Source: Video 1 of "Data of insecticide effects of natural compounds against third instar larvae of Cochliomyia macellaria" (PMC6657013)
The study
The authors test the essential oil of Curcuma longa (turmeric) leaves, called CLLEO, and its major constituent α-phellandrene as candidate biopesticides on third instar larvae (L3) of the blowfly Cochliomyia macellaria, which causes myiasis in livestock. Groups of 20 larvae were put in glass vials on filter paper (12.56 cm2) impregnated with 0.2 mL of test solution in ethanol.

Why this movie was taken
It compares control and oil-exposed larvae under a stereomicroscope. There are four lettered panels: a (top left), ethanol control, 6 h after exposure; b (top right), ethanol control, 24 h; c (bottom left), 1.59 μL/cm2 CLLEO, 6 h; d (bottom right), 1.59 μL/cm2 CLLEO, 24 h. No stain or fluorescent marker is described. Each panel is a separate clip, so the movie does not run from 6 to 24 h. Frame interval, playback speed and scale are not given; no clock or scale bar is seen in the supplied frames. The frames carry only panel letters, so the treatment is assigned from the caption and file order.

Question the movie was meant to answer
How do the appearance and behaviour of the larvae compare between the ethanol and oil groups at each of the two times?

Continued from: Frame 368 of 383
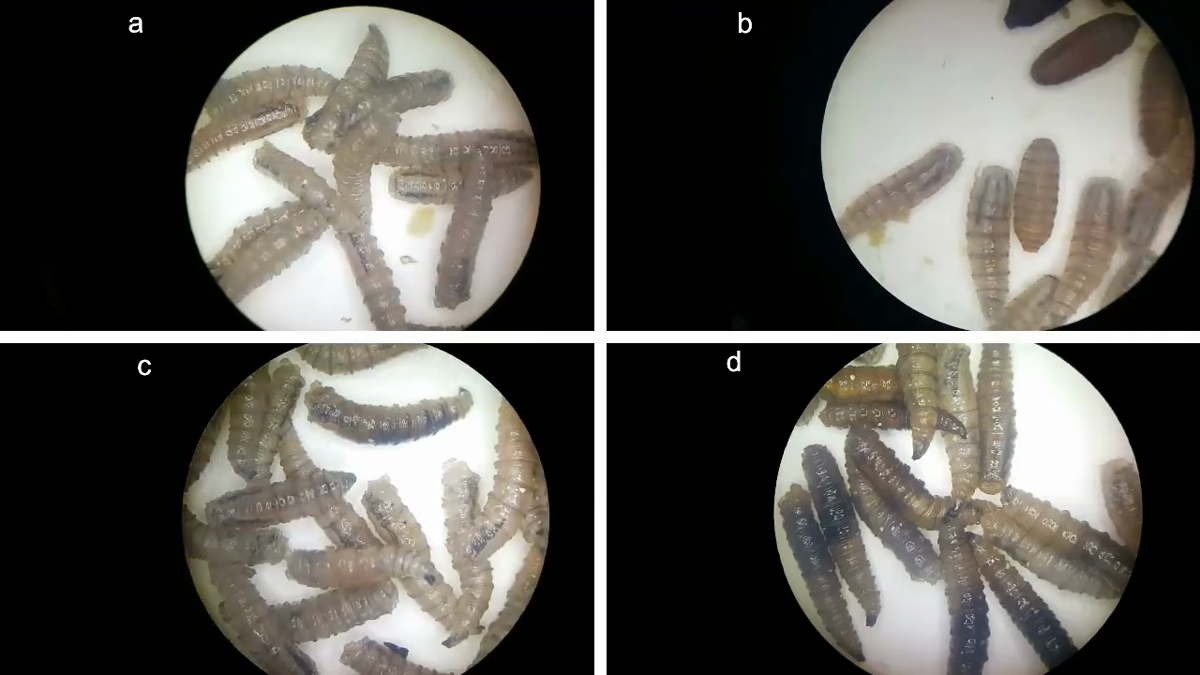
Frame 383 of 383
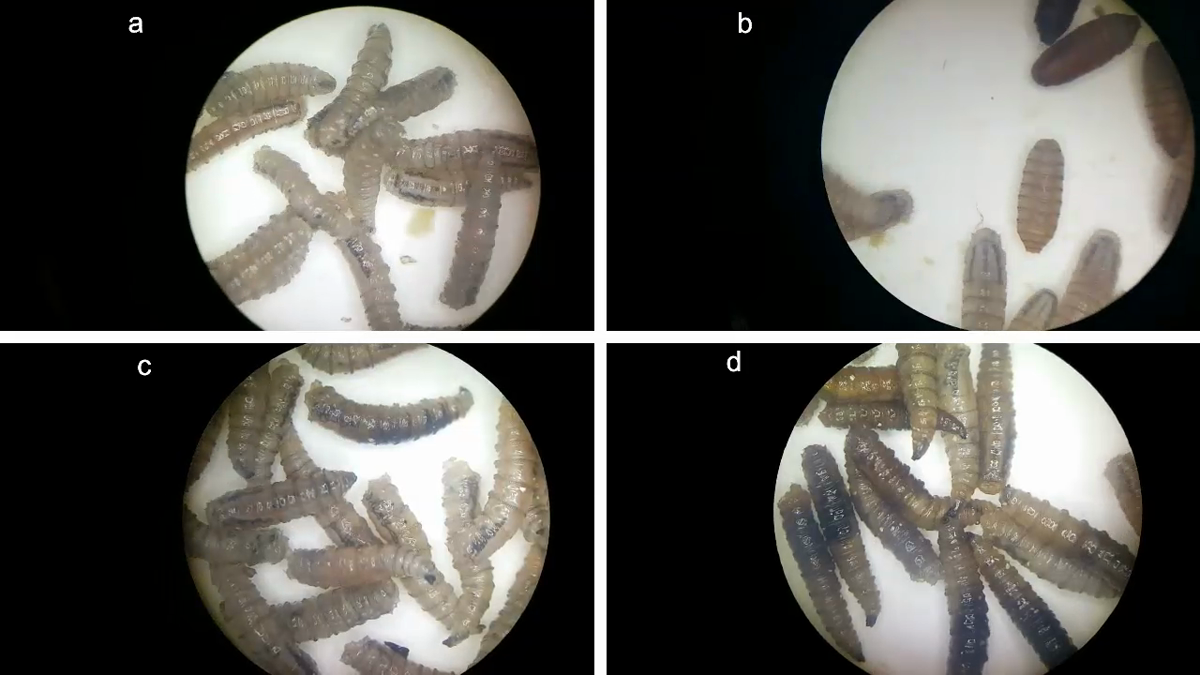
The 24 h ethanol larvae complete their dispersal by crawling outward, leaving the light-brown ringed body alone. In b, three blunt rears showing the probable tracheal trunks are drawn steadily away, and a fourth larva leaves quickly along the edge. One rear swings briefly sideways before following its front, while the larva by the pale fragment bends sharply at the end. With no neighbour touching it, the ringed body does not move, and its length and width are within about 5% of those seen when it lay clear of neighbours near frame 179. This is the best support yet that its pivots were passive and that it is in early pupariation. At 6 h, a control in a withdraws its dark-tipped front from the cluster.

In c, the upper-edge larva makes only small flexes of its dark tip, and in d the pale edge larva slips outward while the darkened larvae stay fixed. Overall, ethanol larvae keep motor control and some reach puparium-like form by 24 h, whereas oil-exposed larvae darken without shortening into barrels and are mostly motionless, apart from at least one in each panel that is probably still alive. This fits a strong but uneven toxic effect, with mechanism and mortality untested here.

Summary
Blowfly maggots crawl with a hydrostatic skeleton: body-wall muscles squeeze a fluid-filled body, and one-sided contraction of the front segments steers it, as measured in Drosophila larvae [PMC3156121]. At pupariation, cyclorrhaphous flies shorten into a barrel whose cuticle hardens and darkens over hours [PMC5412940]. The four panels are separate clips of unknown real duration. In a and b many frames are held over from the one before (between about frames 64 and 203), so sudden jumps there do not measure speed.

The 6 h ethanol larvae (a) bent, stretched and slid over one another throughout. In the 24 h ethanol group (b), pale larvae crawled and cast their heads from the first frames and largely dispersed by frame 383. Beside them lay tanned barrels, a nearly black body and a shorter, light-brown ringed body, probably early in pupariation. These turned without reshaping, mostly when touched, and the ringed body stayed put once left alone (frame 383).

Oil-exposed larvae at 6 h (c) were unevenly dark and mostly still, but one at the upper edge extended, retracted and hooked its dark-tipped front repeatedly. At 24 h (d), many were extensively darkened, long and motionless, while one paler edge larva bent, turned on its long axis and lifted its blunt end. Both movers were probably alive.

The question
The ethanol larvae are evenly pale and active at 6 h. At 24 h they are a mixture of active larvae and puparium-like bodies. The oil-exposed larvae are patchily dark and nearly all motionless at 6 h; at 24 h many are much darker, still larval in shape, and almost all fixed. The movie answers the visible comparison clearly: compare all panels in frames 1, 101, 191, 278 and 383. It answers only partly what the oil does. Stillness cannot separate paralysis from death, no larva was followed from 6 to 24 h, and each panel shows only some animals from one vial. Treatment is assigned from the caption.

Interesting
First, darkening in d is regional, often leaving part of a body paler (frames 1 and 383), and occurs without barrel formation. It could be melanisation, tissue death or gut contents. The pattern is clear, the cause uncertain; the same oil also darkened and slowed larvae of another blowfly, Lucilia cuprina [PMC6251368]. Dissection, phenoloxidase assays and time-lapse of single larvae would help, with heat- or cold-killed larvae as controls.

Second, the motionless oil-exposed larvae remain long rather than strongly shortened. This may favour loss of muscle drive over sustained contraction, though relaxation after death would look similar. My confidence is low. Body-wall muscle recordings and early filming during exposure could test it.

Third, the edge larvae in c (for example frames 6 to 20, 91 to 133, 164 to 207 and 305 to 337) and d (frames 10 to 18, 207 to 245 and 317 to 352) keep moving but are not seen to crawl forward. Self-movement is near certain in c and likely in d, where part of the animal is hidden; the darkened neighbour that shifts in d was probably pushed. They may have had a lower dose, lower sensitivity, or be recovering: with α-phellandrene, the oil's major constituent, some L. cuprina larvae were reported to regain movement by 24 h [PMC6251368]. Isolating each larva, probing it, and scoring recovery and adult emergence after transfer to clean paper would test this.

